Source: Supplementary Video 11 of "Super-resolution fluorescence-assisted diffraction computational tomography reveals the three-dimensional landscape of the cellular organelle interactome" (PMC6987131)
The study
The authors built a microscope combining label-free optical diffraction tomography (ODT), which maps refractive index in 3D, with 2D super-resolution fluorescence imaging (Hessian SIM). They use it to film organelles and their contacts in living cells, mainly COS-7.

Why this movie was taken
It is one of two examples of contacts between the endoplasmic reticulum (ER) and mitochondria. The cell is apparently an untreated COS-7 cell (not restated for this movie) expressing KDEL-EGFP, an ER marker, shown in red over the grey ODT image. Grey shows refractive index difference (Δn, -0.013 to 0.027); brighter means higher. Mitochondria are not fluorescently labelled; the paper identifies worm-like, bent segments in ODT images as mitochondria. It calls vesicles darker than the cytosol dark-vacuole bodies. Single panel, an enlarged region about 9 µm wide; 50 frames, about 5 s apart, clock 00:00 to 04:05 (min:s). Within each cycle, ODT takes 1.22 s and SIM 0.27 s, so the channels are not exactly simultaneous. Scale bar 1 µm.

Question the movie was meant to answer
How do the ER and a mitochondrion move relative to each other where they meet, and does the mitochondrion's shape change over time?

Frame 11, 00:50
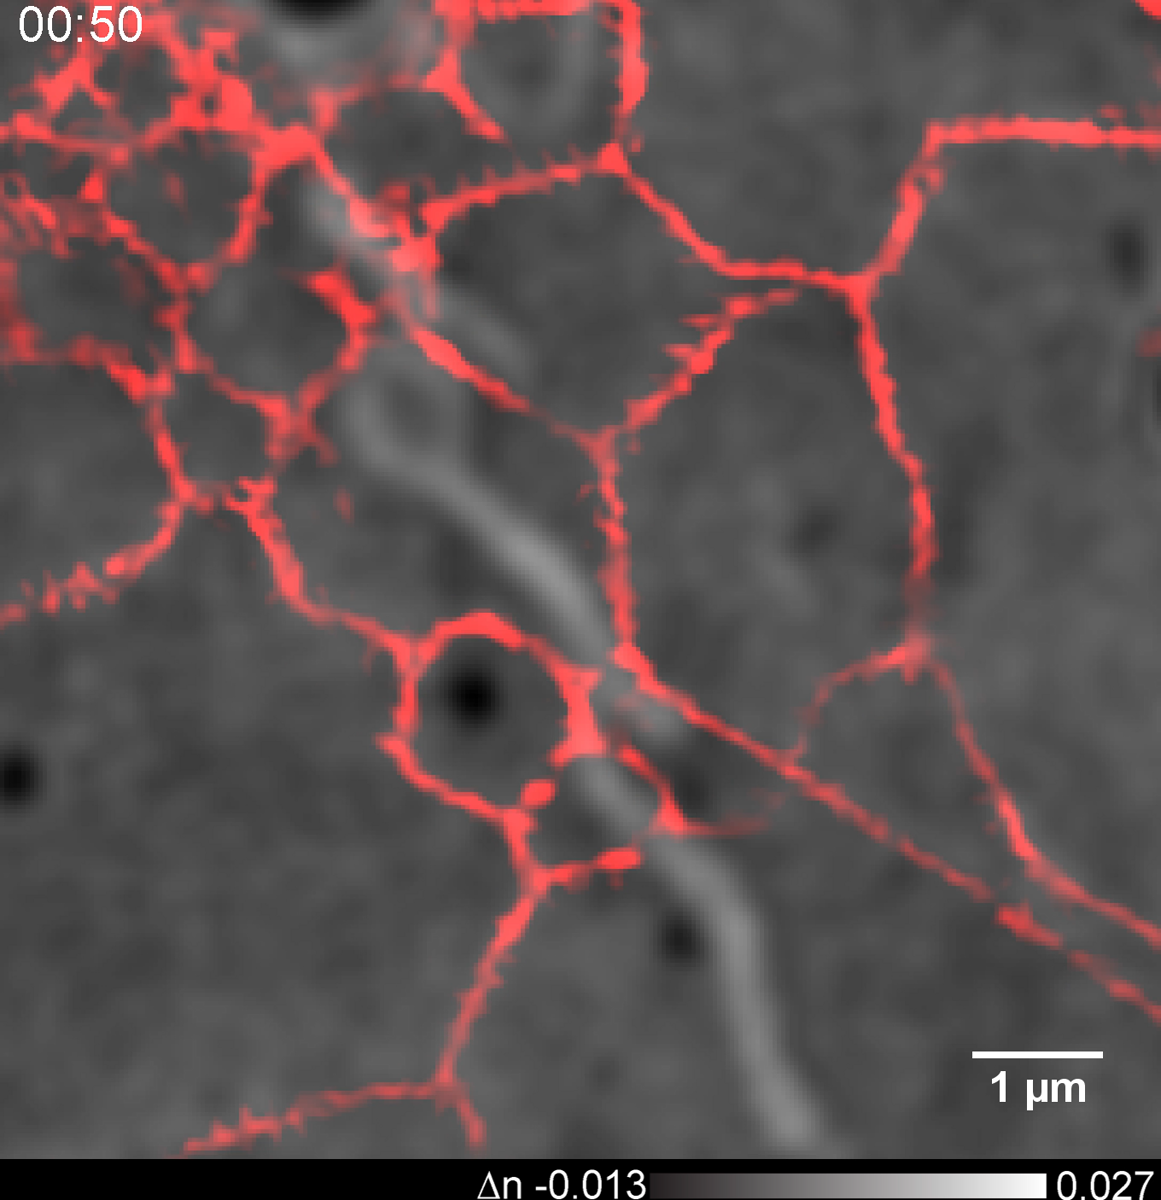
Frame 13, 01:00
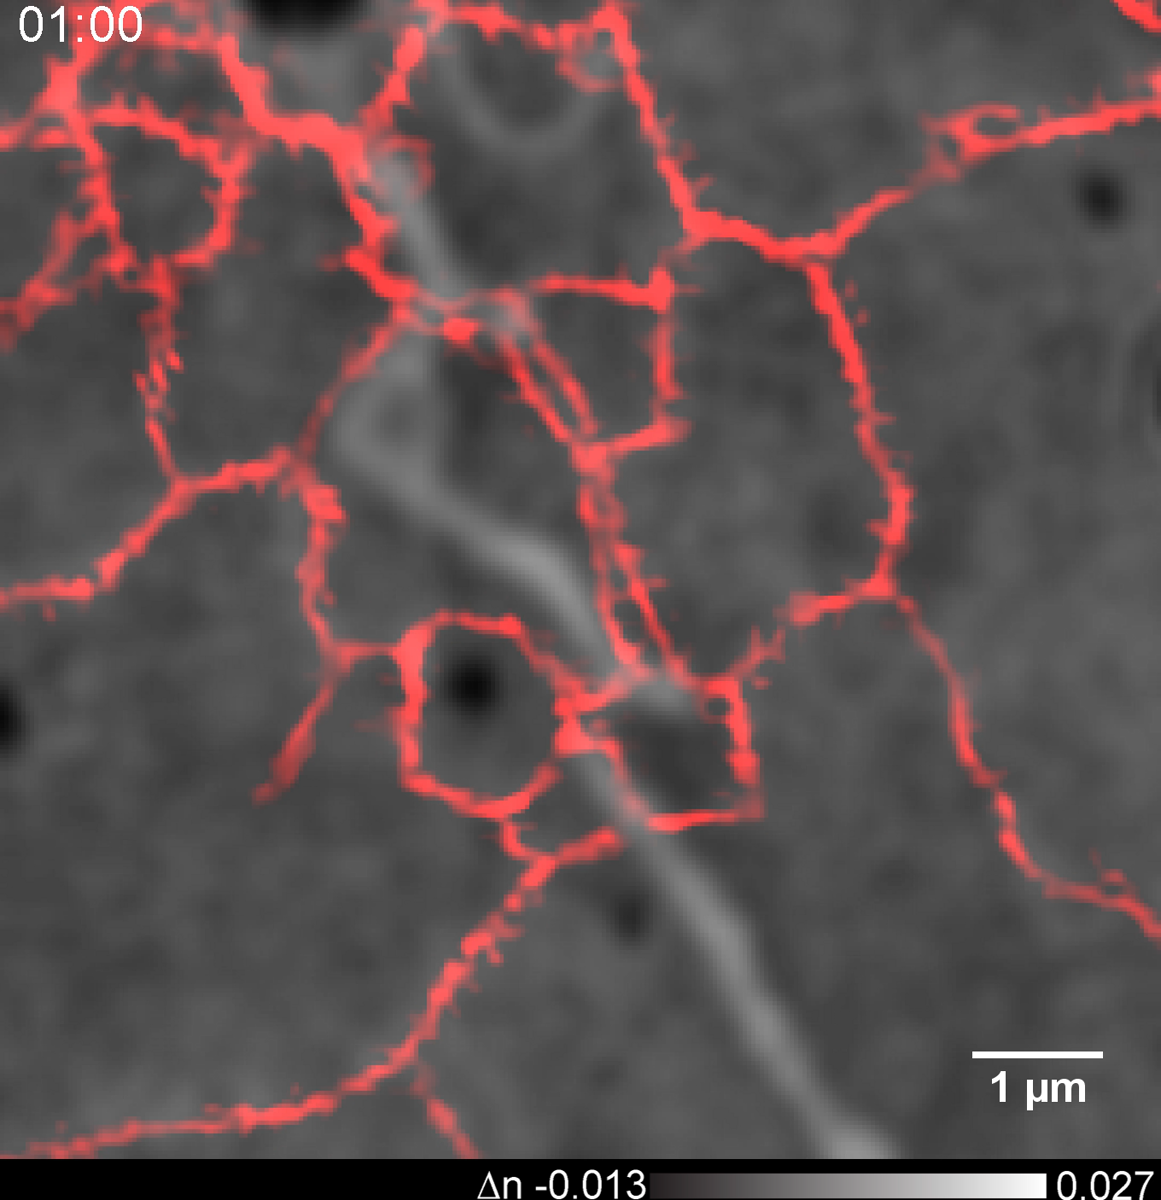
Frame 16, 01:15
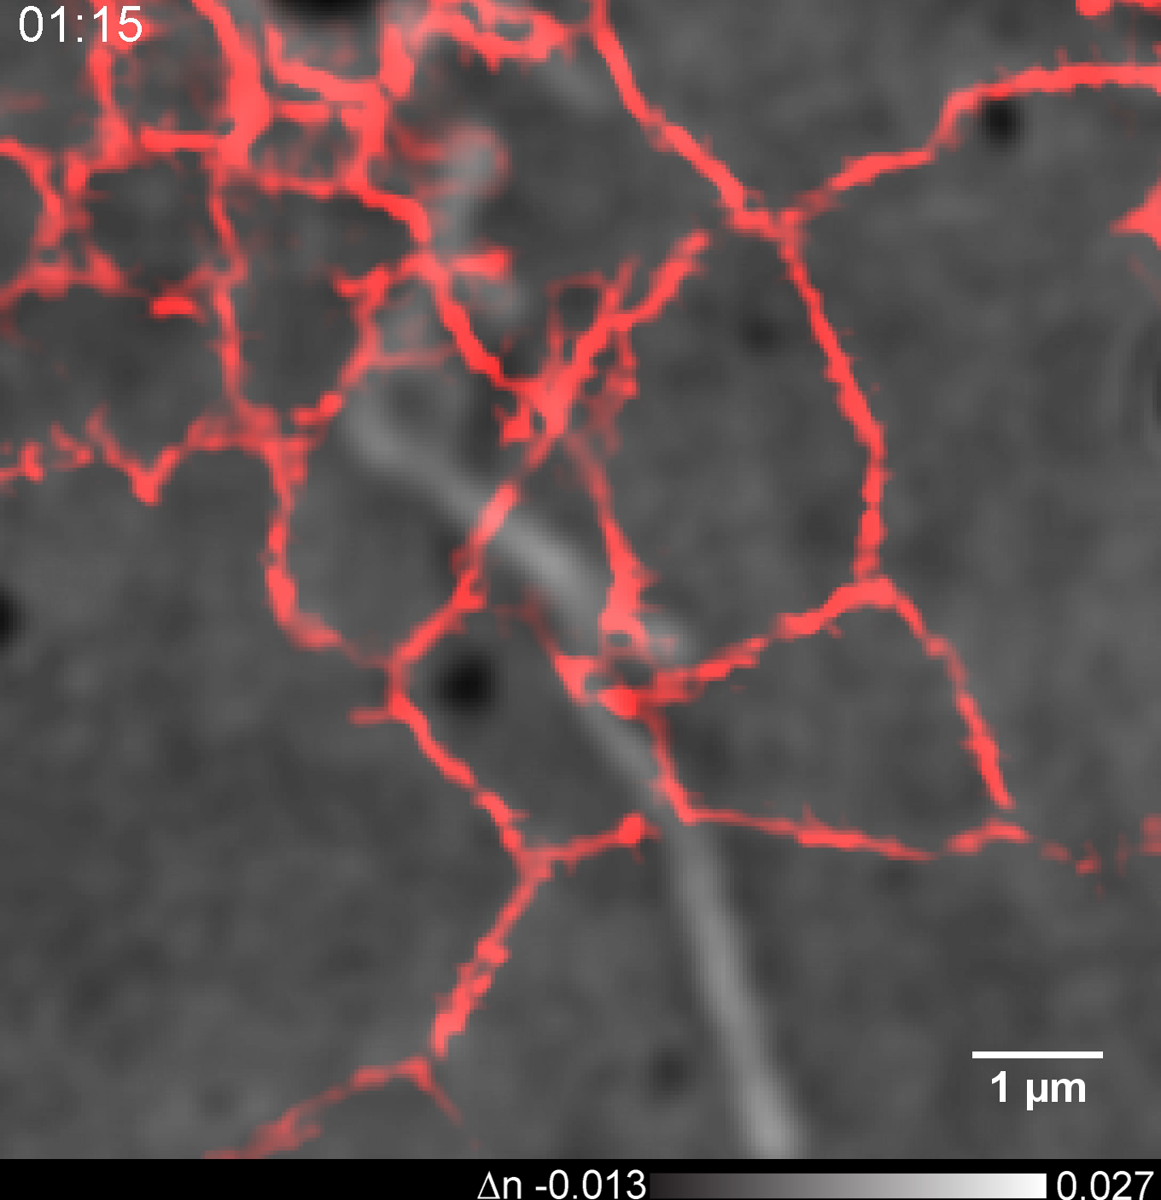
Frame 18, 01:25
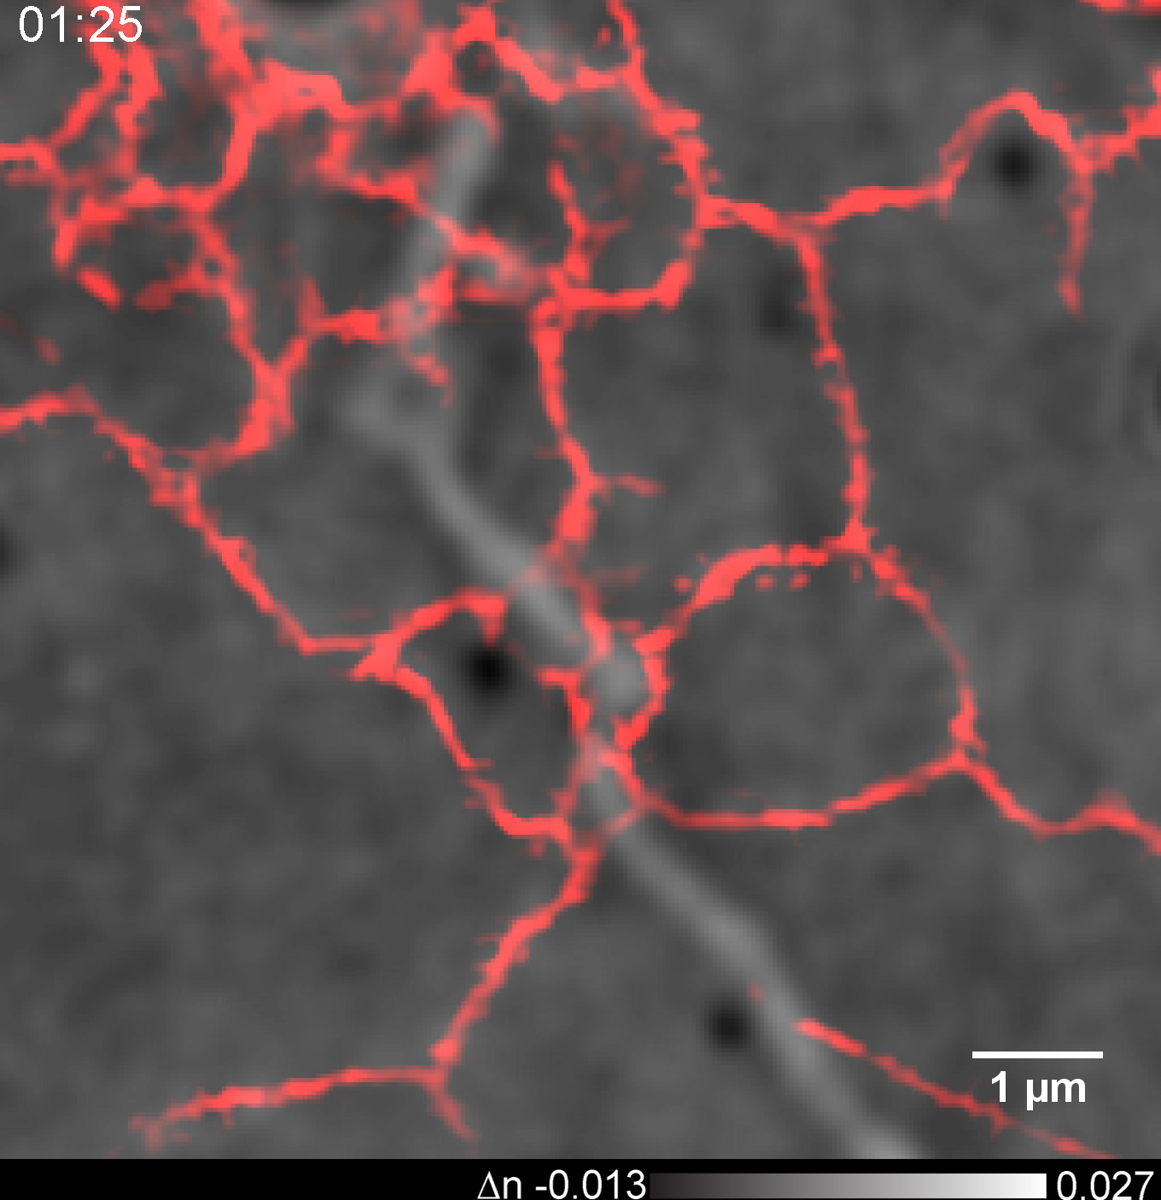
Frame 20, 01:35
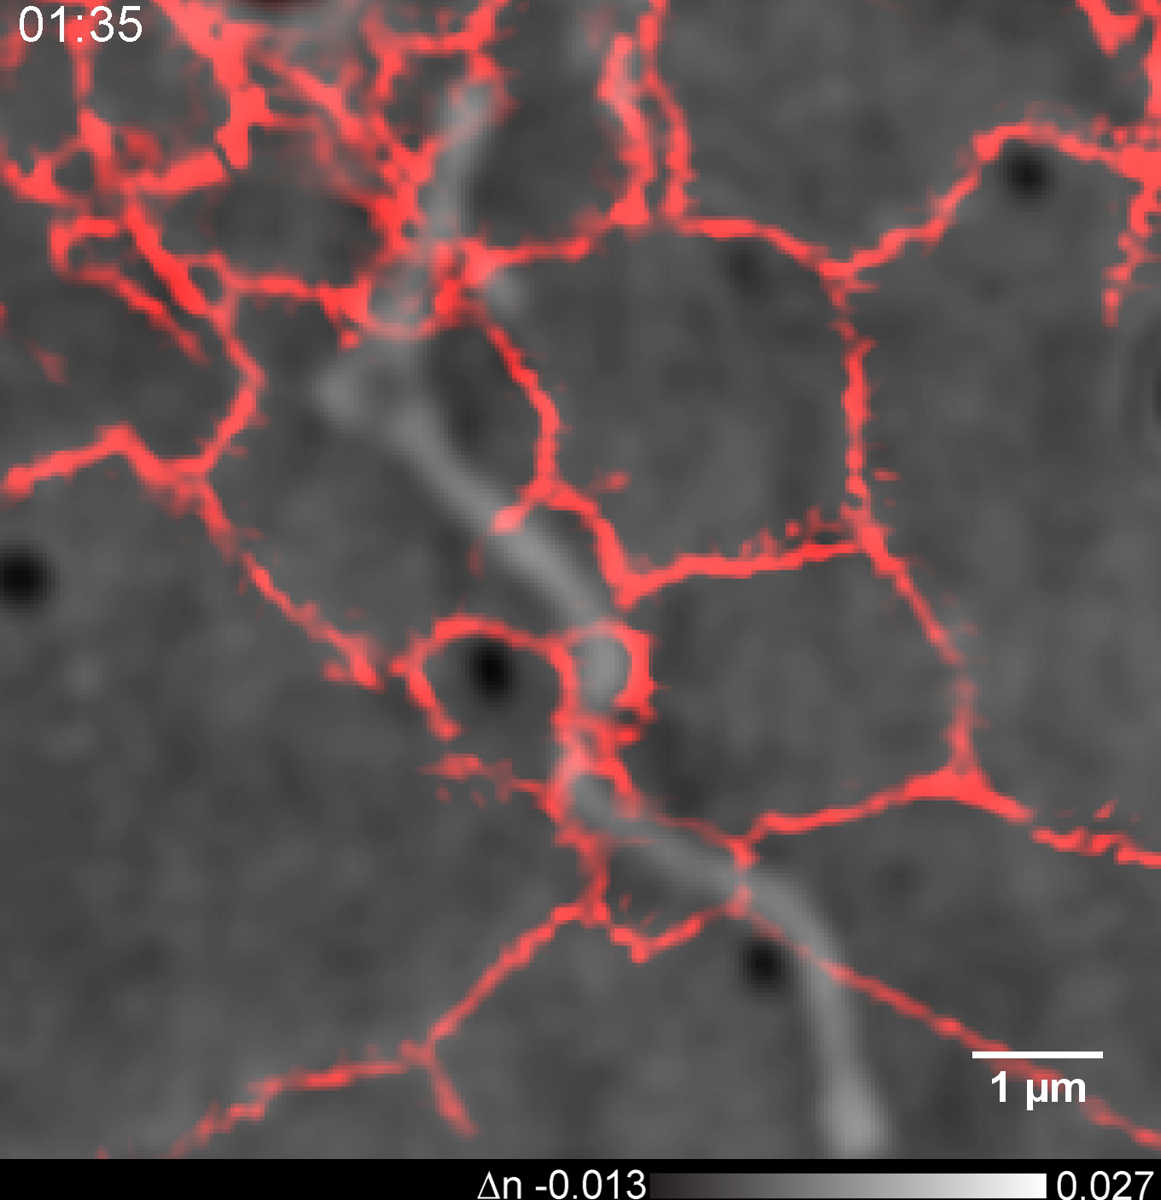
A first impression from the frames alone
The loop may be a true closed ring that opens by losing one limb, not a curl that unwinds. Frames: at 00:50-01:20 the loop has two limbs that both meet the rod near an ER junction. By 01:30-01:35 it is a small triangle. At 01:45 the limb that led directly to the shaft is missing: the shaft ends bluntly and a knob stays joined to the rod. By 02:10 only the outer limb remains and connects rod to shaft through a sharp bend, which becomes the hairpin. Inference: a curled tubule should unwind into a longer path, whereas loss of one limb of a closed ring gives this hairpin without releasing a fragment. It happens in the same 10 s window as the neck loss lower down. My notes favoured a curl and did not test this.

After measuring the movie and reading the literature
A mitochondrial ring opens by losing one side
In one movie, a ring-like part of a mitochondrion opened when the image of one of its two sides faded to background within about 10 seconds, while the other side stayed and became a hairpin bend.

This report rests on one event. The tests that would settle it, a 3D trace and a mitochondrial label, cannot be run on this movie.

Mitochondria are usually drawn as threads, but they can form rings. Here a COS-7 mitochondrion carries a small eye: the tubule seems to split into two thin strands around a hole and rejoin. The first reader saw it from 00:50; in the ODT channel it is there from the first frame. An automatic search finds the hole in 19 of the first 20 frames and in none of the next ten.

How does it open? I measured the weakest point along each strand. The inner strand read 11-21 grey levels above background up to 01:35, then 14.4 at 01:40, 6.8 at 01:45 and 2.6 at 01:50. From 01:45 to 02:25, 7 of 9 frames lie below the 95th percentile of empty cytosol. The outer strand dimmed but stayed above the 99th percentile in 9 of 9 frames, and became the hairpin. Loss of one limb is therefore what the pixels show. That the ring was truly closed, and that the limb was cut rather than withdrawn, is inference.

A curl that unwinds fits less well, because the tubule at first enters and leaves at opposite poles and no extra turn of length appears afterwards. The length test is weak: the outer route had already varied from 3.5 to 4.4 µm, and the ends were placed by hand. Other results also speak against certainty. The inner strand had dipped and recovered earlier; the other links dimmed in the same frames, as with a focus change; the upper junction is somewhat bright. The hole is not fully dark (median 6.9), and the sheet in Video 12 overlaps it at its low end, so a thin film is not excluded. The reader's detached shaft end at 01:45 is overstated: a weak link to the knob remains.

An ER cause is not shown. ER was near the strand just before loss, but also in earlier frames without loss, and about half or more of the mitochondrion is always within 0.2 µm of ER.

The paper prints the ring and the opened state in Fig. 4b, but its arrows and text concern only the neck below. Loop disruption by fission is built into network models, rings and lassos in healthy cells are known, and loop remodelling was filmed in a protist. Rings appear in 4 of 4 other movies opened; a second one-limb opening was seen in none. What is left as new is a single clear example of an expected kind of event.

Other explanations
(a) Curl that unwinds, about 12%. FOR: no 3D; curl-like loops in Video 14; somewhat bright upper junction. AGAINST: opposite-pole attachment, selective loss of one limb, no extra turn of length afterwards (weak).
(b) Inner limb tilts out of focus, about 10%. FOR: the other links dim too in frames 22-26. AGAINST: those recover and the inner limb does not by 02:25.
(c) Thin sheet or indented spheroid that tears or reshapes, about 8%. FOR: rings in CCCP-treated cells are mostly indented spheroids (PMC5762872); the hole's median minimum is 6.9, not zero; a halo could mask a thin film. The Video 12 control is not decisive: sheet medians were 14-15, but its 5th percentiles (1-4, possibly including pixels outside the sheet) overlap this hole's minima. AGAINST: clear two-limb shape and 5 of 19 minima near background.
(d) Two mitochondria touching around a gap, about 4%: not excluded without a label.
(e) Image artefact, about 1%. Background steady at 73-76, no repeated or spliced frames; ODT channel used without the ER overlay.

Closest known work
Nearest opened: PMC3486901, a fission-fusion network model that includes loop segments and their disruption by fission. Same: ring opening by a cut is expected. Differs: modelled, and about separate loops rather than a ring inside a tubule.
PMC6310254 (opened): live imaging of the Crithidia mitochondrion with loops, tubule fission and transient fenestrated sheets. Differs: a protist network.
PMC11216622 (opened): review; donuts and lassos occur often in healthy cells and are attributed to self-fusion; warns of indented spheroids. Opening not described in the parts read.
PMC5762872 (opened): CCCP rings mostly lack a true hole.
PMC9725753 (abstract only): ER-associated fission and fusion nodes.
Left as new: one label-free time-lapse example of a ring within a COS-7 tubule opening by loss of one limb.

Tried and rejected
ER proximity as a trigger: not distinguishable from ordinary ER closeness. Recoil of cut ends: none. Video 12 sheet as control for a thin centre: not decisive, because I compared a sheet median with a hole minimum. Contour length: weaker than I first wrote, since length varied by almost 1 µm before opening. Second example in Video 14: looks like uncurling around a dark vacuole, not limb loss. First saddle script failed, fixed in a check. Landmarks were placed by hand, and routes in frames 22-26 cut inside the knob. No calls were left for further tests.

